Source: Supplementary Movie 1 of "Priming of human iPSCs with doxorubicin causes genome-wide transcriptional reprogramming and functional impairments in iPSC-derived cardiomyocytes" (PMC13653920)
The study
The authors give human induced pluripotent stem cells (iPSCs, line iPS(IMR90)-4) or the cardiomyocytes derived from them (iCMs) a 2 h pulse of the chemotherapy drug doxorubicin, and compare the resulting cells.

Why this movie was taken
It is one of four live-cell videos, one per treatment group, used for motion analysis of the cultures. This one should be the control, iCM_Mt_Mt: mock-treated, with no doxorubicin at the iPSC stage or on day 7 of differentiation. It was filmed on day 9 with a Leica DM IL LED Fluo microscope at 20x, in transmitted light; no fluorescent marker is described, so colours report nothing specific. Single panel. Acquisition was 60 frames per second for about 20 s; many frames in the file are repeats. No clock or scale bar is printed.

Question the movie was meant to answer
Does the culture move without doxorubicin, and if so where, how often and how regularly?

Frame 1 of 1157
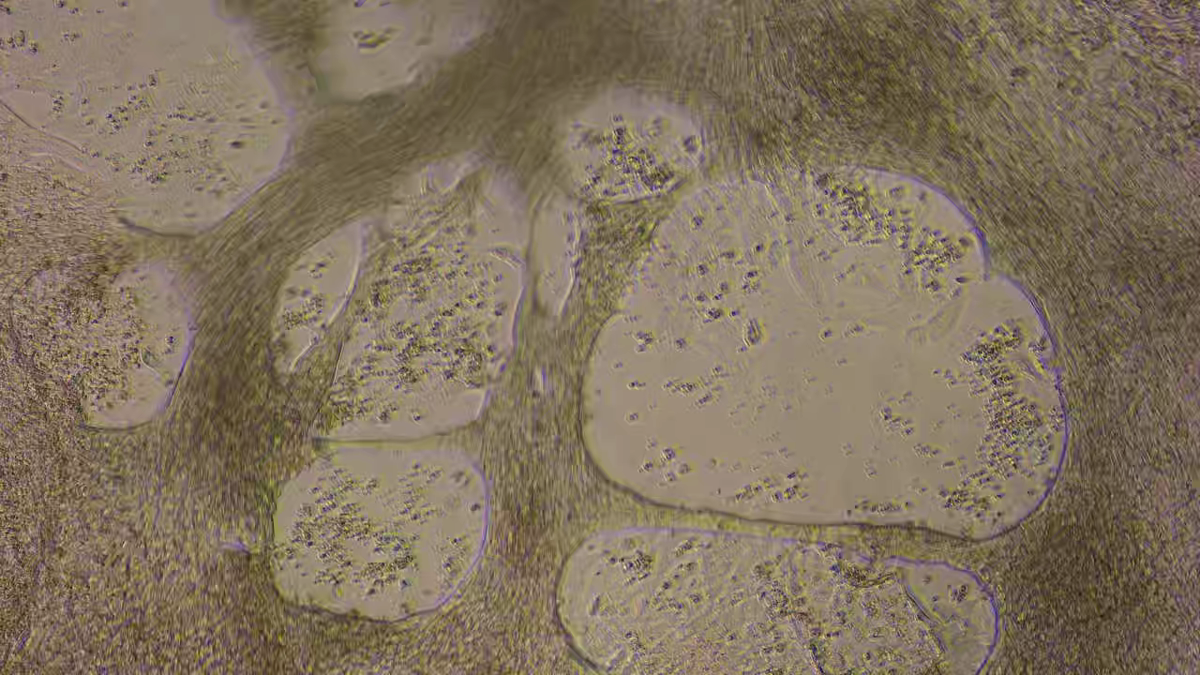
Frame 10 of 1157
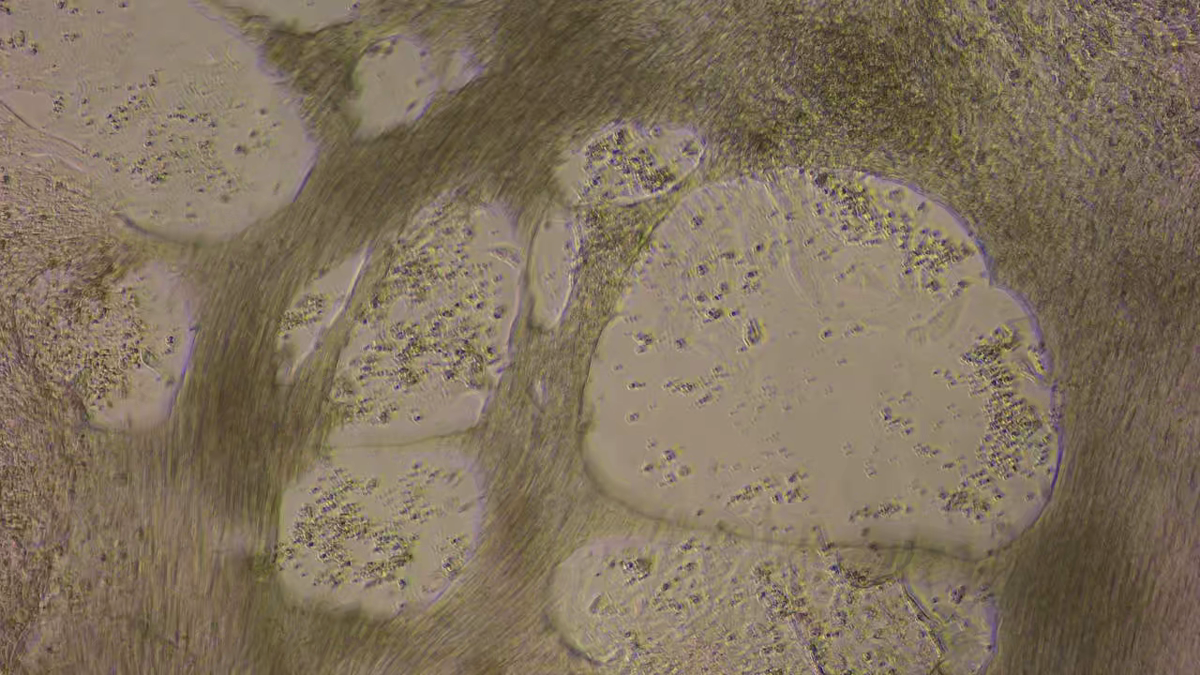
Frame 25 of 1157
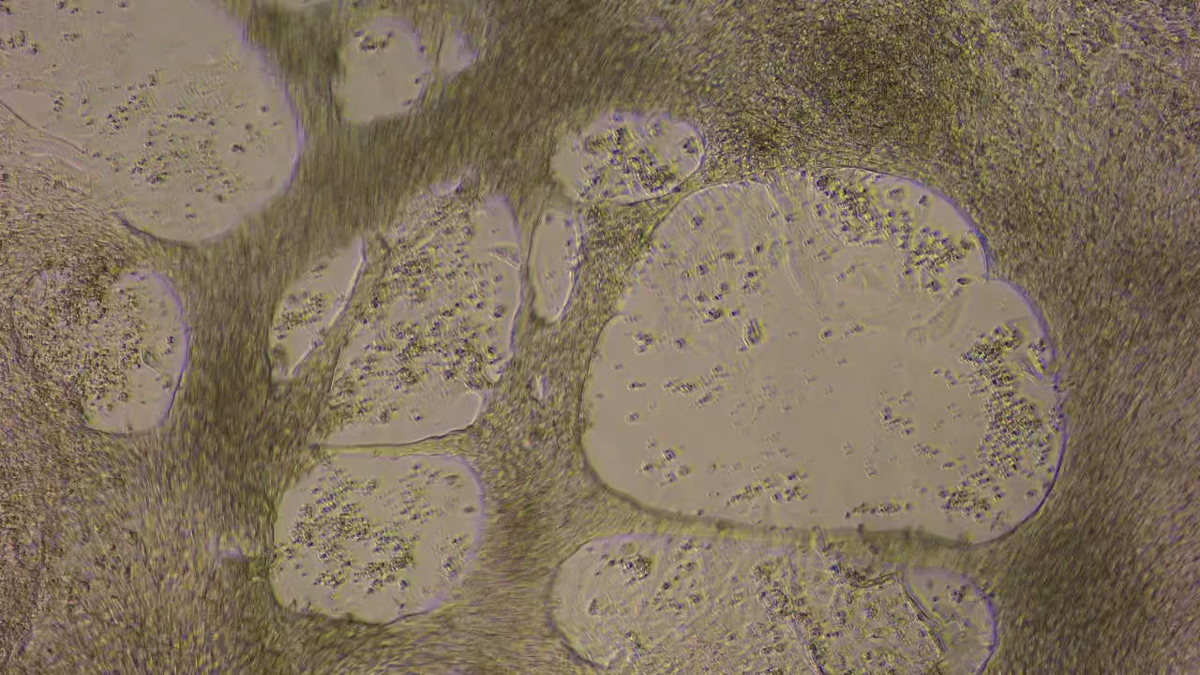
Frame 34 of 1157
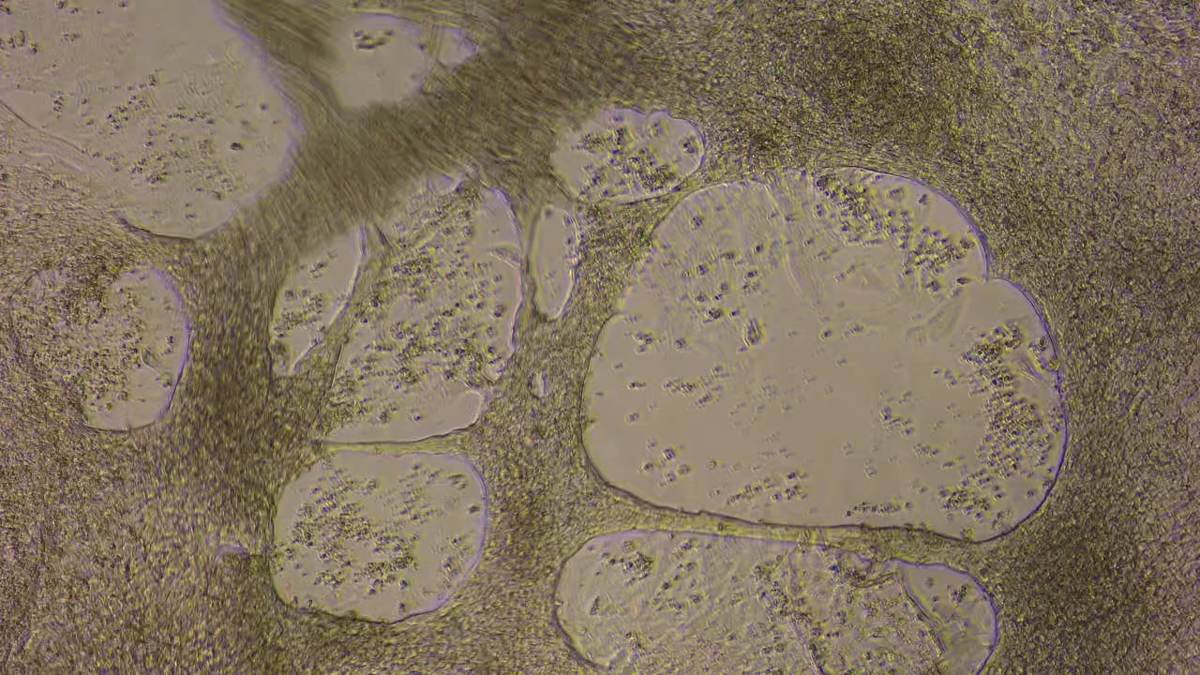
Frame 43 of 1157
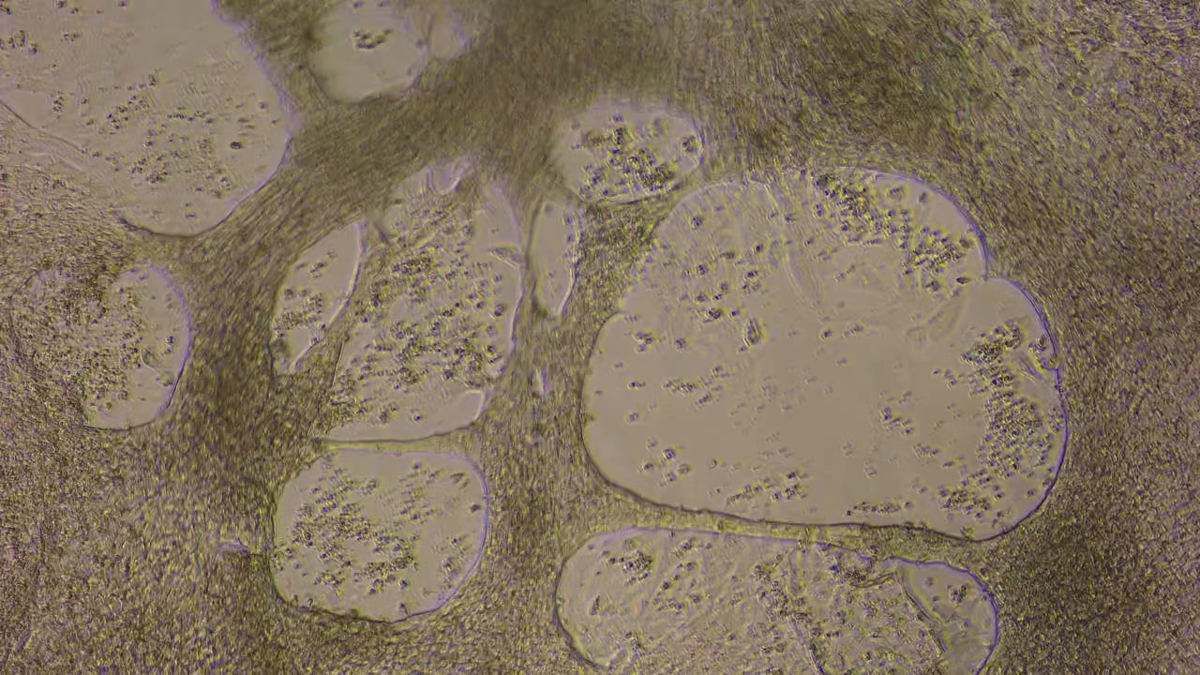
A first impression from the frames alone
Sequential tug-of-war: tissue that moves first may shorten early, then be stretched by later muscle. Seen: each beat has two strokes in different directions. The band first slides toward the top right, roughly along its own axis (frames 412, 723, 994), then swings down (frames 10, 953, 1150) and returns by another route, so the path is an open loop. The notes measure the lower sheets as about 5-6% smaller at the low extreme, with the top-right tissue about 3% stretched. Known: in dyssynchronous hearts, early-activated wall shortens first and is then stretched by late-activated wall. Inference: this sheet may do the same in two dimensions, with early muscle at or beyond the top right pulling first and losing to the lower sheets. A single motion trace would mix the two strokes and could misreport contraction time.

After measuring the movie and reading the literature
Heart-cell sheet: one patch shortens, then gets stretched
In one beating sheet of lab-grown human heart cells, a patch at the upper right shrank slightly early in the beat (caught in 18 of 25 beats) and was stretched later in every beat, while tissue below it was shortening; why the regions differ was not tested.

The movie shows a contracting sheet of iPSC-derived cardiomyocytes pierced by holes. The first reader proposed a tug-of-war: top-right tissue shortens early and is then stretched by the lower sheets. What would refute it was that all regions shorten together, or that the top right never shortens.

What cannot be tested comes first. There is no calcium, voltage or force signal and the field is cropped, so why regions differ, and whether the early shortening is active, stay open.

Neither refutation holds in this one culture. Only 155 distinct images exist, about six per beat, so beats were pooled by position on the motion loop, which runs in one sense in 153 of 154 steps over 25 turns. The band lifts right and up, then swings 24 px below rest by another route.

The top-right patch loses area in the lift (-1.5% by flow, -2.6% by patch matching) and gains it in the downswing (+3.2% and +3.5%). Stretch was caught in 25 of 25 beats, early shortening in 18. Only the right half of the patch is net stretched; the left half only shortens. Lower-left and pillar tissue is first stretched, then shortens; lower-right only shortens. Top-right and lower strains are in antiphase (r = -0.72 and -0.79).

Several results weaken this. The static hole shows false strain following the top right (r = +0.81). Lower-left stretch was caught in 15 of 25 beats, and mid-beat the two methods disagree on its sign. The right edge barely tracks the top right (r = -0.10). A simulation with a rigid top right returned only 0.02% and 0.11%, so leakage and blur do not explain the main result, but it tested flow only.

Two corrections follow. The early pull converges on or beyond the top edge. And electrical delay is not shown: the lag is about 0.17 s, coarse at this sampling, whereas published conduction of 0.19-0.23 m/s should cross such a field in milliseconds. Uneven force or contraction time is likelier, but untested.

In 2 of 3 other movies some blocks lengthen 3-4% while others shorten. The same-patch sequence was secured in none.

The paper reports beating frequency from scalar distance traces; Fig. 9A could not be opened. Cell-scale shortening and stretching of neighbours is published on rigid plastic, and passive stretch has been suggested in sheets. What remains new is a measured tissue-scale strain reversal in one culture: a new case of a known kind.

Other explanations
(1) Slow electrical spread or block: for, same order on 153 of 154 steps; against, the lag is about 30 times longer than published conduction predicts, though day-9 tissue may be slower; untested. 0.25.
(2) Different force, calcium, contraction duration or adhesion with near-simultaneous activation: for, PMC9299844; untested here. About 0.5.
(3) Top-right patch not contractile, squeezed by an off-frame contractor and then pulled: small strain, left half shortening along x and right half along y, no voltage or calcium. About 0.2.
(4) Artefact of repeated frames, blur or flow smoothing: leakage is real (hole r = +0.81 with top right), but the rigid null returns about 0 and patch matching agrees. About 0.05 for the stretch, 0.1 for the early shortening.
(5) Tilt or out-of-plane motion of thick tissue: not tested; about 0.1 for the early phase. Rivals overlap and do not sum to one.

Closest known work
Nearest: PMC9299844 (opened by keyword). iPSC-cardiomyocyte monolayers on rigid plastic or glass show multiphasic contraction despite identical action potentials; its cell-array model has strong cells shortening, neighbours stretched, then shortened cells stretched as neighbours' force grows. Same culture type and mechanism. Left as new: a measured tissue-scale area strain that reverses sign in one patch in antiphase with others.
PMC7511828 (opened by keyword): contraction starts at multiple sites out of order with excitation; the centre 'may be passively stretched'. Stretch suggested, not measured, in the passages read.
PMC8828044 (opened by keyword): asymmetrically paced heart tissue; says mechanical dyssynchrony could not be modelled there.
PMC10716988 (not opened, abstract opening): early shortening then systolic rebound stretch in single-ventricle patients.

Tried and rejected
A fixed 0.745 s period smeared the beat (R2 0.74) and iterative phase fitting drifted; replaced by angle around the loop. Flow-only strain was not trusted because of hole leakage. A large patch-matching run gave no output and was rerun smaller. Patch sizes for lower-left, lower-right and right edge in blurred images are uncertain (match about 0.5, SD 2-6%). Loading other movies ran out of memory and was redone at quarter resolution. Block extremes there of up to about 20% straddle hole edges and were not used. Movie 2's cycle order failed (34 forward, 25 backward steps), so only same-bin contrasts are used. In Movie 4 the dense core blocks hardly strain (within about 1.3%) and its rest frame is uncertain.

